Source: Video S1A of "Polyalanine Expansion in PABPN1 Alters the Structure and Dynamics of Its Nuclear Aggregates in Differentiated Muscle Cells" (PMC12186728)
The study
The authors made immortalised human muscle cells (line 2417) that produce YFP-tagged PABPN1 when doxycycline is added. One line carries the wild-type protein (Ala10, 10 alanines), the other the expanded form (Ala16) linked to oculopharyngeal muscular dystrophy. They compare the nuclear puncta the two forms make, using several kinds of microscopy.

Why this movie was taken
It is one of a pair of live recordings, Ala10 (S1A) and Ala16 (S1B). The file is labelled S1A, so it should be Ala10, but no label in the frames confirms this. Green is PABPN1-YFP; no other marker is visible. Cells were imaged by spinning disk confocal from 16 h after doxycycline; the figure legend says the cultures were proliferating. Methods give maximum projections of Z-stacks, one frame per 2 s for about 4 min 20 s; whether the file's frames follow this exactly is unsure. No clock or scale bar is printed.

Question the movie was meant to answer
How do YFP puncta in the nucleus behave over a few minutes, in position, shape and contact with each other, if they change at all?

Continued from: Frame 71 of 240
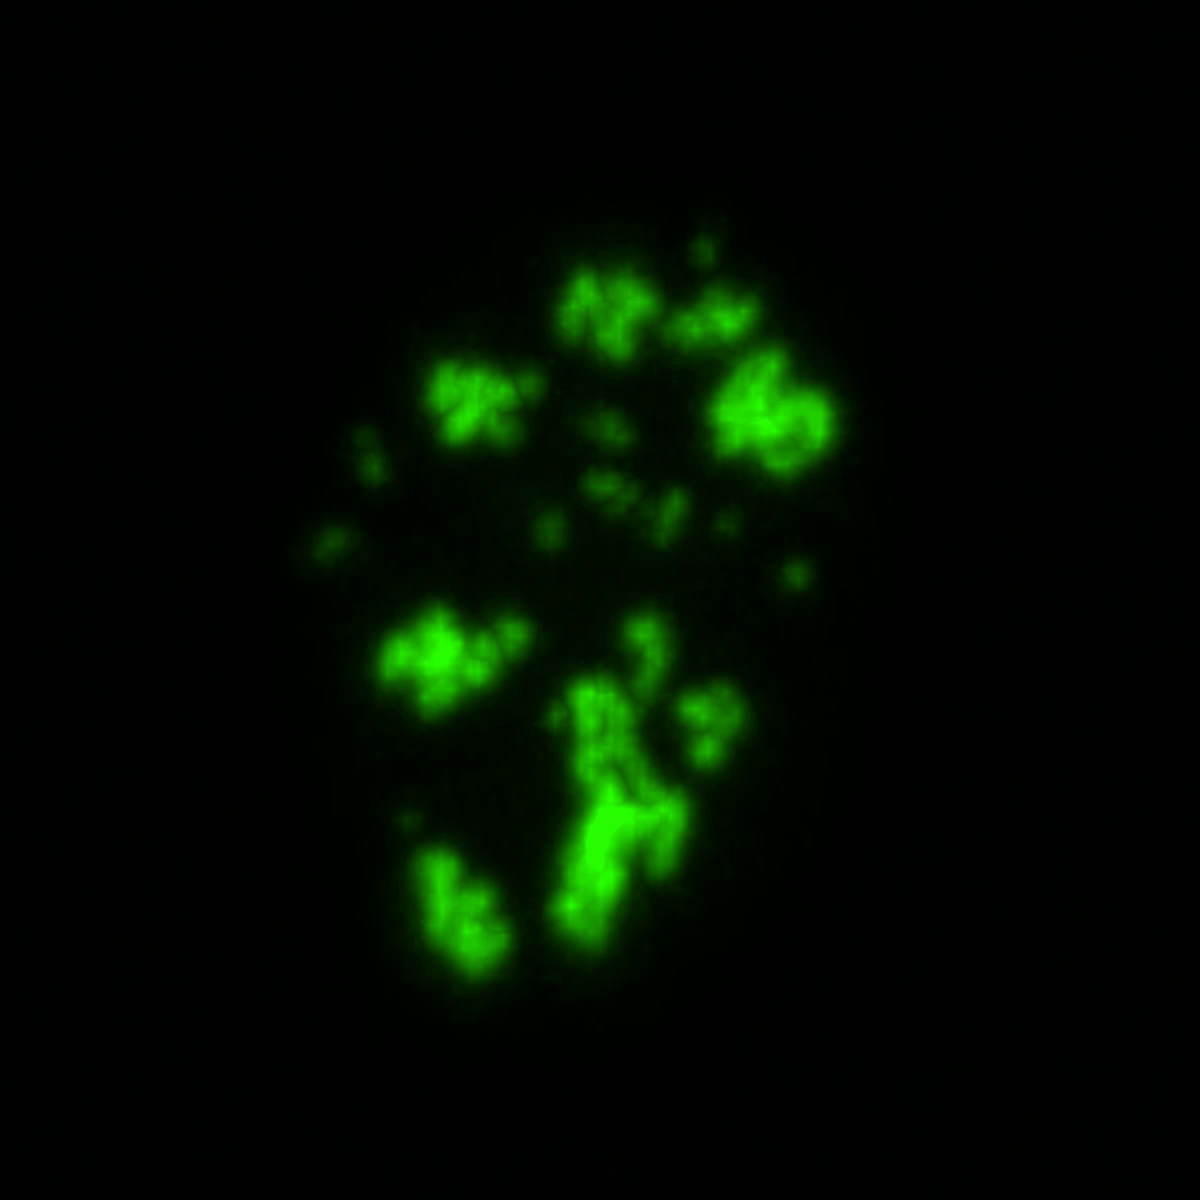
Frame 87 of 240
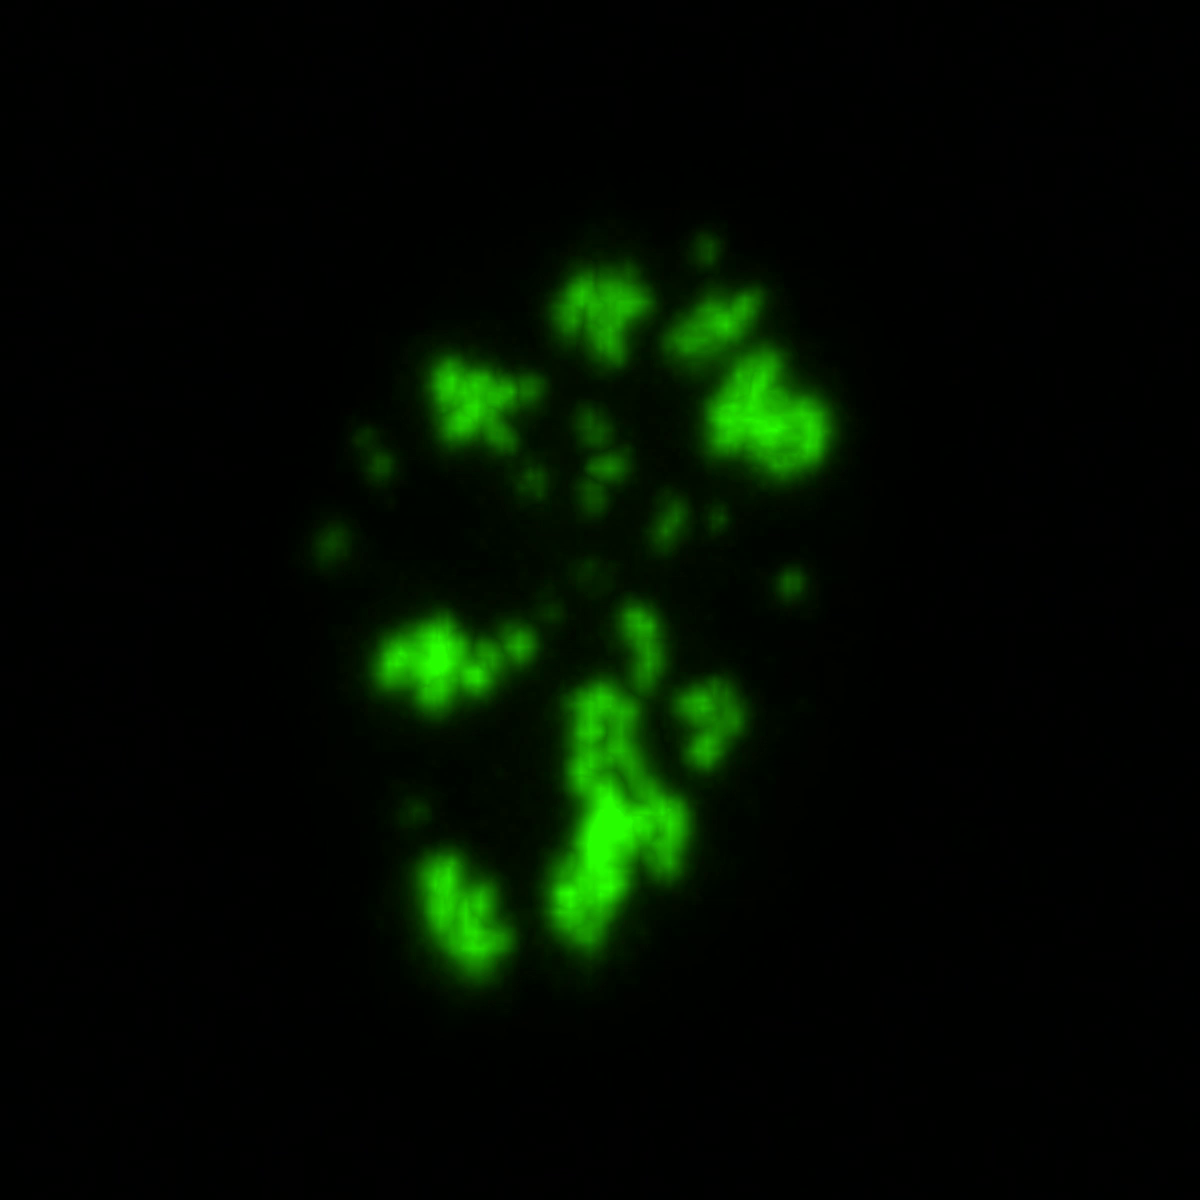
The roaming PABPN1 puncta range across much of the nuclear interior and reach more large clusters, again without visible absorption. One faint punctum comes to the tip of the curved body and is gone a few frames later, then another, or the same one, appears there and also goes. A third briefly nears the big lobed cluster at the nuclear edge. Between these excursions the roamers stack into short rows with seams still visible, as in the final trio; because each picture projects a stack of planes taken in turn, one fast roamer might be recorded more than once in such a row. The rod-shaped punctum keeps its place beside them, which again points to local restraint.

The faint punctum at the branched cluster's flank is no longer distinct. It may have left, changed depth or joined, so this is not evidence of uptake.

Subunits within clusters also loosen: the side chain of the cluster across from the curved body separates into bead-like units that stay in line, and the two-lobed body near one pole straightens. Durable but flexible links would explain both, although tilting in depth could contribute.

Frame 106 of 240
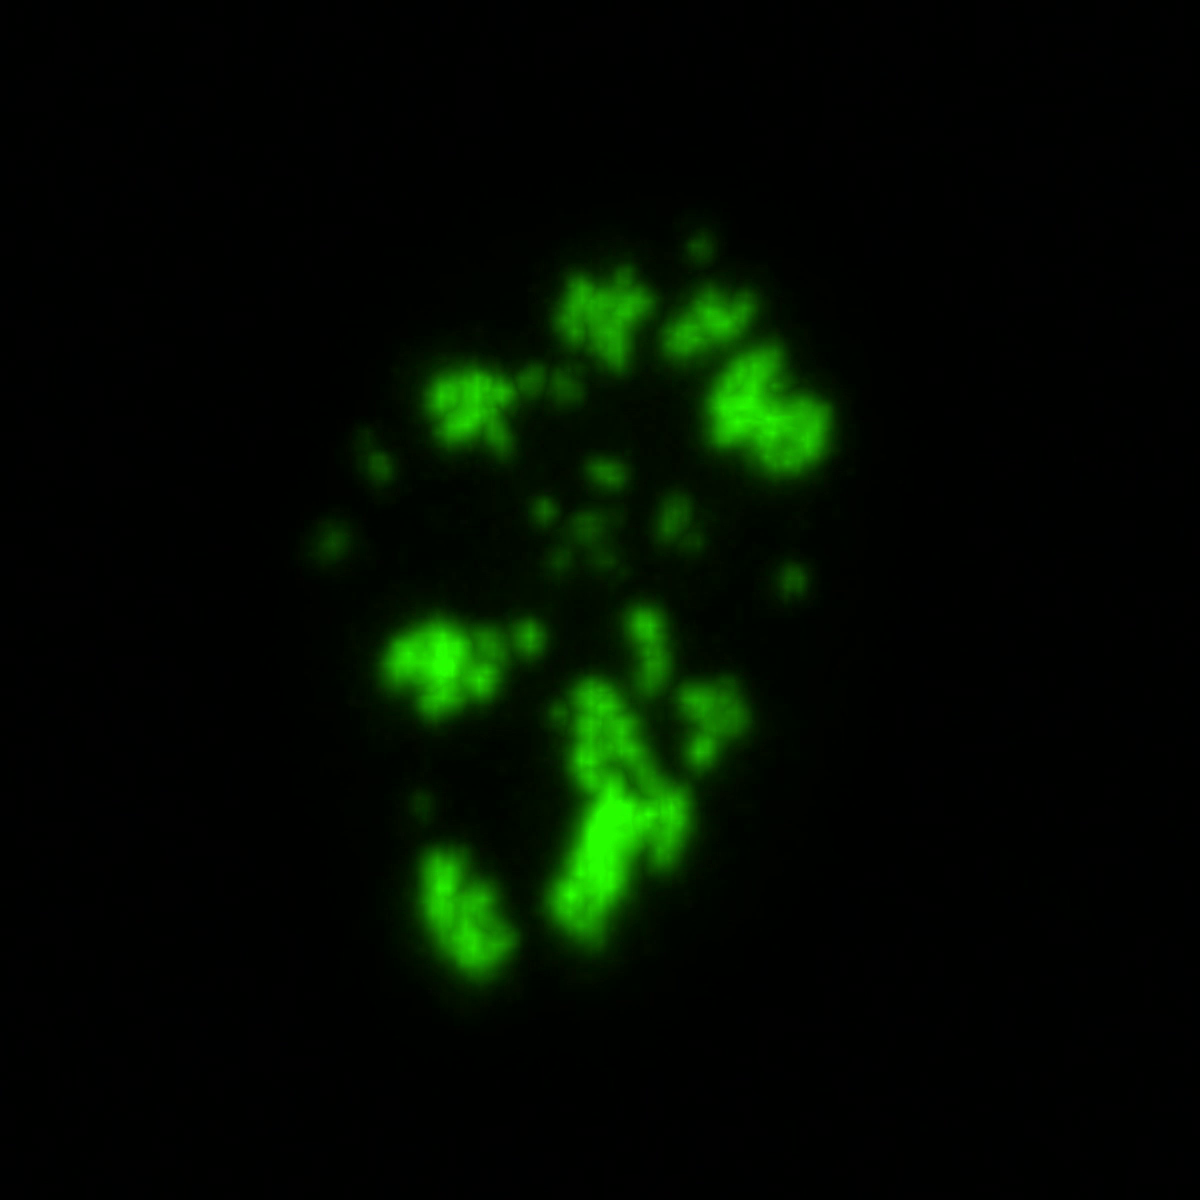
The roaming PABPN1 puncta again sample the large clusters and come away. One presses against an arm of the X-shaped cluster, almost merging with its outline, and that arm is free again a few frames later. Others reach the side and tip of the curved body, which is clear again by the end. These brief contacts argue against strong adhesion or rapid coalescence, although overlap in depth could mimic some of them.

Amid this traffic, a brighter oval punctum in the nuclear interior barely leaves its place, so not every punctum in this group roams; a local tether or chromatin pocket probably holds it. The faint punctum at the branched cluster's flank is distinct again for most of the interval, so its earlier disappearance was probably not absorption.

The clusters' own junctions also give way. The end bead of the side chain draws apart from its neighbours, which pack closer to the main cluster, and the resident beside the X-shaped cluster opens a narrow gap. This fits loosely linked subunits.

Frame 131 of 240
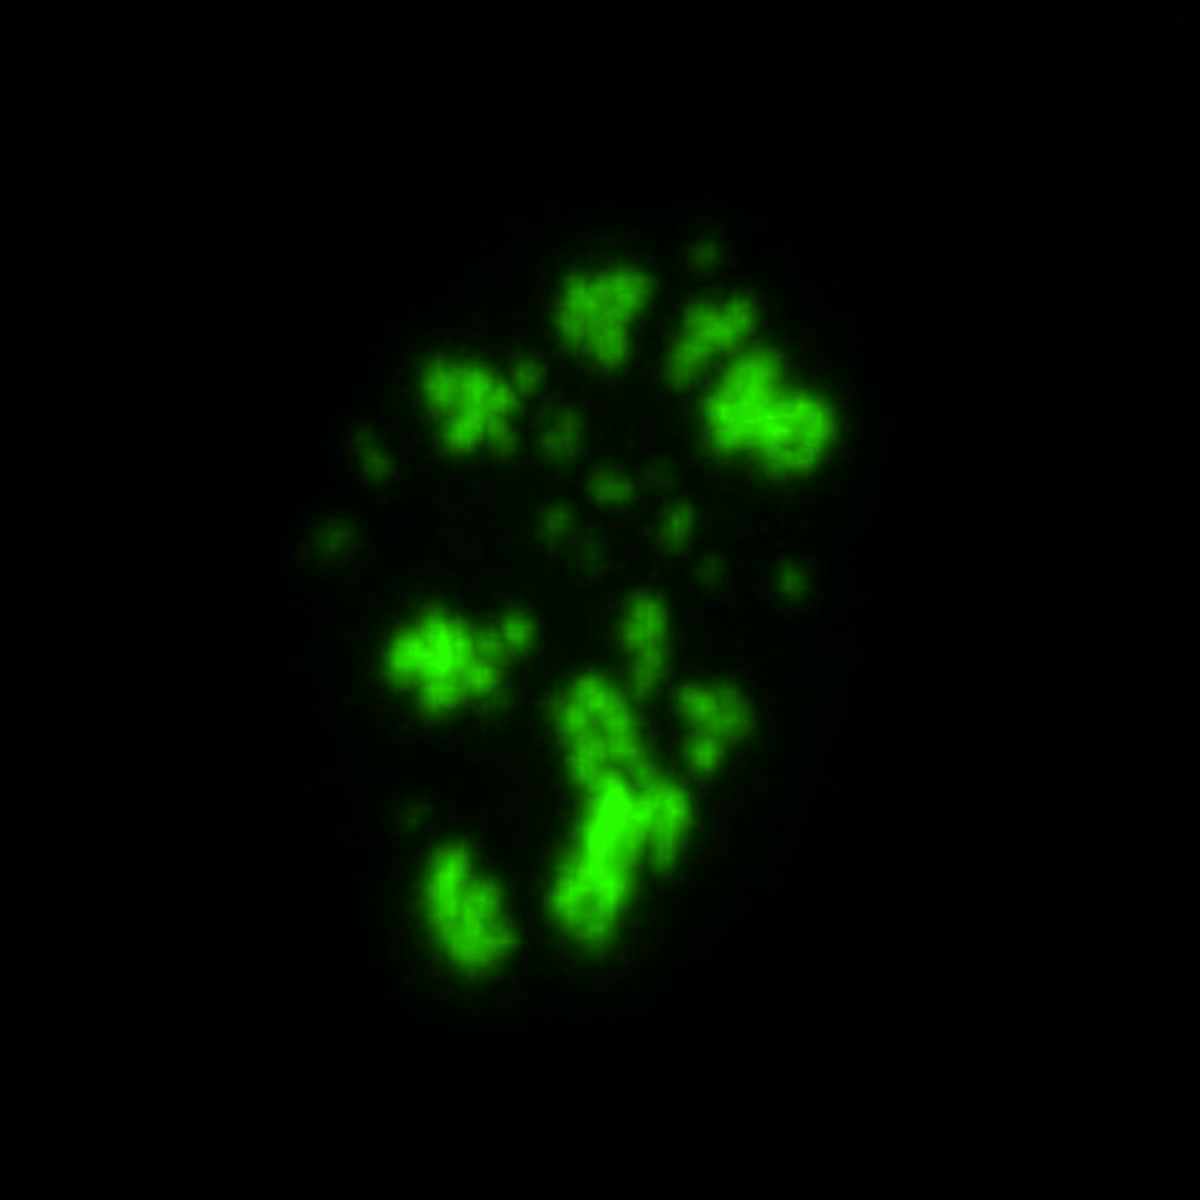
The PABPN1 puncta continue to trade neighbours without visible coalescence. One roamer comes up against the lower leg of the X-shaped cluster, then joins a crowd in the nuclear interior within a few frames and leaves that leg free. Another faint punctum appears beside the side chain's end bead and seems to slip along that cluster to the margin of the dark area beyond it, so that margin is not closed to small bodies. The oval punctum and the rod keep their places throughout. The rod's faint companion, however, shifts to its tip, detaches and drifts toward a nuclear-edge punctum, so the restraint I suggested for that pair probably holds the rod alone.

The larger bodies also rearrange. The big lobed cluster at the nuclear edge narrows its notch to about half its initial area, a partial compaction or a turn in depth. The side chain's end bead returns against its neighbours, and the resident presses onto an arm of the X-shaped cluster, then separates slightly. The two-lobed body near one pole stretches into a taper, then shortens and swings nearer the big lobed cluster, its boundary still discernible. Weak, flexible links under random nuclear forces would explain this. The punctum at the branched cluster's flank is no longer distinct, and its fate is unclear.

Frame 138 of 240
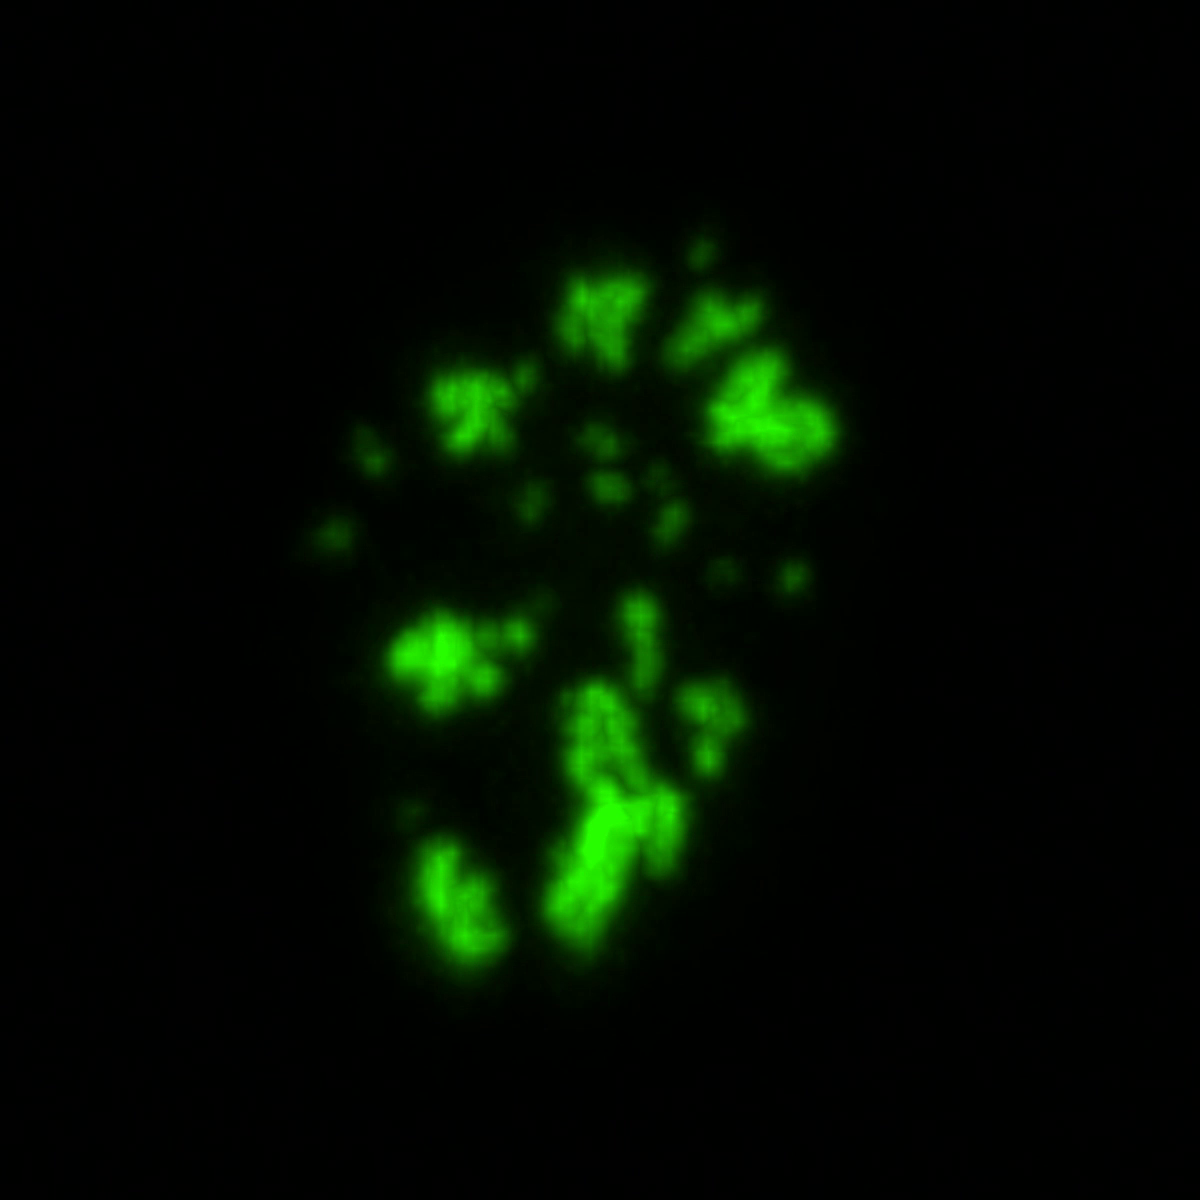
The branched PABPN1 cluster reshapes from within while its overall plan holds. The pore in its lower limb fills in and the limb slims and shifts sideways, while the bridge to its side arm thickens; the cleft below that bridge stays open. Rearrangement of subunits about lasting junctions explains this better than relaxation toward a sphere, although a tilt in depth could also hide the pore. The two-lobed body near one pole swings and tapers into a wedge, with a clear gap to the big lobed cluster, so their closeness did not lead to fusion.

In the interior, roamers gather around the oval punctum and disperse, and one ends beside it with a seam between them. A faint punctum appears near the side chain's end bead just as one is lost from the interior, so it may have crossed over, but its path is not traceable. The rod tilts in place, again fitting a local tether.

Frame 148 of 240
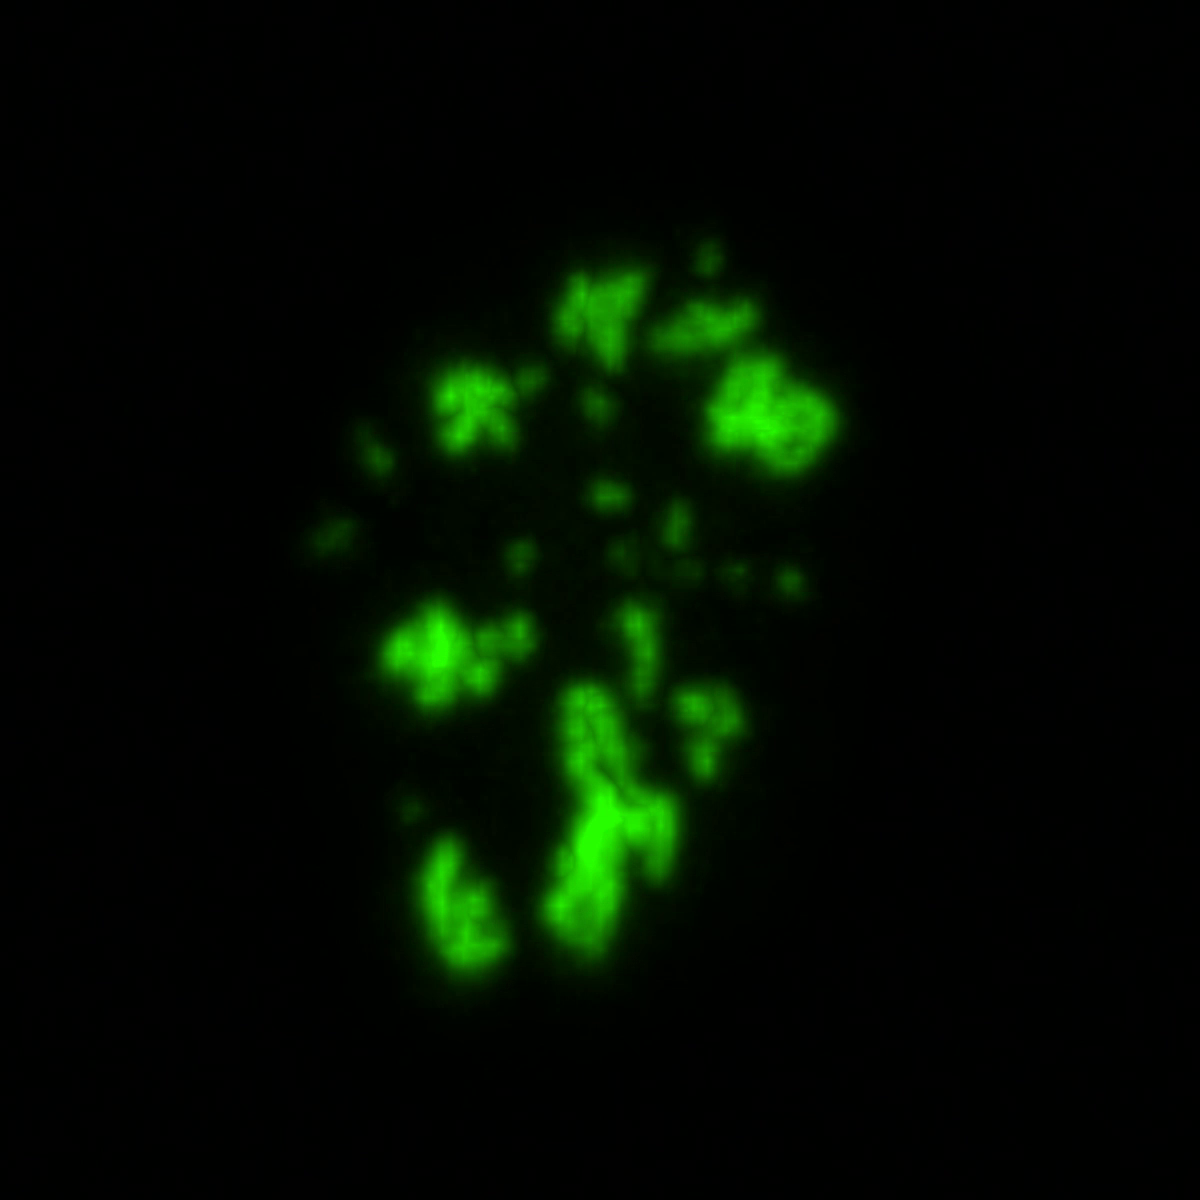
The big lobed PABPN1 cluster at the nuclear edge gives the clearest compaction so far: the notch between its lobes fills within several frames and its outline becomes rounder. This is what a viscous, liquid-like body would do as its lobes merge, but a faint internal seam persists and the lobes could instead have rotated over one another in depth. Whether the notch reopens will help separate these.

Other bodies do not round up together with it. The branched cluster's upper part slims while a narrow slit opens at its junction with the side arm, and the gap to the curved body widens, so its subunits keep shifting around joints that hold. The two-lobed body near one pole swings and lengthens again.

Roamers briefly line up like beads between the oval punctum and the nearest pole, then spread out. One nears the X-shaped cluster and moves off, and a faint one visits the curved body's tip without lasting capture, extending the pattern of weak contacts.

